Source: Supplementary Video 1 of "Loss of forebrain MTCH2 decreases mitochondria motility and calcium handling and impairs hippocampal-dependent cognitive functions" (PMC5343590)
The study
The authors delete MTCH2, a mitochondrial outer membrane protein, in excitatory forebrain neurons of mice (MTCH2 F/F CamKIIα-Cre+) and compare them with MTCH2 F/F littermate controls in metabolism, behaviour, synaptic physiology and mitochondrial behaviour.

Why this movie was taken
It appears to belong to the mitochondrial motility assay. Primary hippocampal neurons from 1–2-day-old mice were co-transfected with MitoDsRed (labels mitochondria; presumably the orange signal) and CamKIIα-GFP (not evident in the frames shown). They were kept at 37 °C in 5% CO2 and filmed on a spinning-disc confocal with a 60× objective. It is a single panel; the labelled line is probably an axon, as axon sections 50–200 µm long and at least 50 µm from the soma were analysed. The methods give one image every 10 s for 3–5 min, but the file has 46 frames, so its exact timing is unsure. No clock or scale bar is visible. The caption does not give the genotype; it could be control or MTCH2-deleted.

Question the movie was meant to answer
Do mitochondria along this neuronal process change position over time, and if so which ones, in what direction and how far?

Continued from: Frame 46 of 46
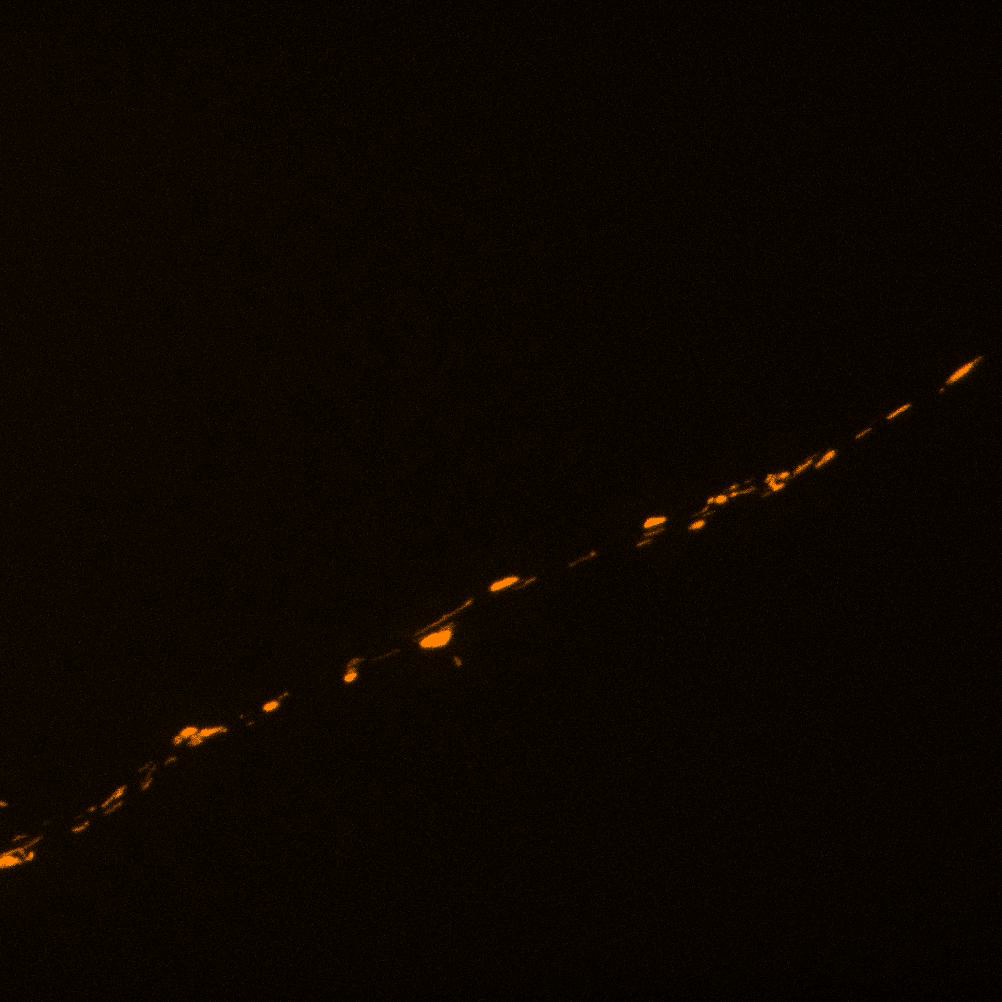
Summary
This neuron maintains a large parked pool of mitochondria along its process, probably an axon, and moves a small pool of slender ones between and past parked sites. Stationary mitochondria can supply local ATP and calcium buffering, while mobile ones redistribute that capacity. Kinesin and dynein on microtubules probably drive the runs, although MitoDsRed shows only the cargo; frequent pauses and reversals are typical of axonal mitochondria (PMC8077471). From frame 1 to about 10, one bright rod ran from beside the irregular body past both small round mitochondria, the largest body, the central body and the sparse stretch into the far cluster. A dimmer short rod came the other way, slowed and hesitated at the central body, then docked beside the largest body from frame 11 to about 26. The irregular body gained a tail around frame 15 and lost it by frame 24. An excursion in the sparse stretch at frame 26 reversed, and afterwards the small mitochondrion there was displaced. Around frame 33, a rod left the central body, met that small mitochondrion and remained stalled to frame 46. At the stated 10 s interval, 46 frames cover about 7.5 min, longer than the 3–5 min given; the companion recording has 31 frames, exactly 5 min, so the interval may hold but is unproven.

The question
Partly. Yes, some mitochondria change position. The large rounded bodies and the long far-end rod stay essentially in place from frame 1 to 46, whereas slender rods and threads move in both directions. The clearest run is the bright rod, which crosses about half of the filmed process in nine frame intervals, in similar steps of two to three of its own lengths, toward the far cluster (frames 1–10). A second, fainter run in the same direction is possible (frames 30–34). Other clear moves are the short rod going the opposite way (frames 1–11) and the launch into the sparse stretch (frames 33–35). Most remaining runs cover one gap between parked sites, with pauses or reversals. Distances in micrometres and speeds cannot be given without a scale or clock. Overlap obscures identities, the unseen soma leaves anterograde and retrograde unassigned, and the unknown genotype prevents any conclusion about MTCH2.

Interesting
First, the small mitochondrion in the sparse stretch looks anchored yet can be pulled. It holds one position to frame 27, sits about its own diameter nearer the far cluster in frames 28–34, and returns at frame 35, each shift coinciding with contact by a traveller. The bright runner passes the same site without moving it. A brief tether between mitochondria, or an elastic anchor, would explain this. Confidence: high for the displacement, low for the cause. Faster imaging with syntaphilin and synaptophysin labels, plus syntaphilin knockdown, would test whether this is a docking site.

Second, the irregular body gains and loses a tail (frames 15–24), but its total signal returns to the earlier level, and its lobes become more distinct by frame 46. This suggests a loose group that hosts visitors. The large rounded bodies could be swollen or tightly packed, and their saturated signal hides internal structure. Confidence: moderate for the group, low for swelling. Super-resolution or correlative electron microscopy would resolve this, and photoactivatable matrix GFP would test whether members share contents.

Third, two mitochondria in one process behave differently at the same time: the bright runner keeps its pace through the central body while the short rod stalls there (frames 3–9). Track crowding alone therefore cannot set mobility; motor loading or tethering of each mitochondrion may. Confidence: moderate for the contrast, low for the cause. Imaging TRAK or Miro on individual mitochondria would test this.

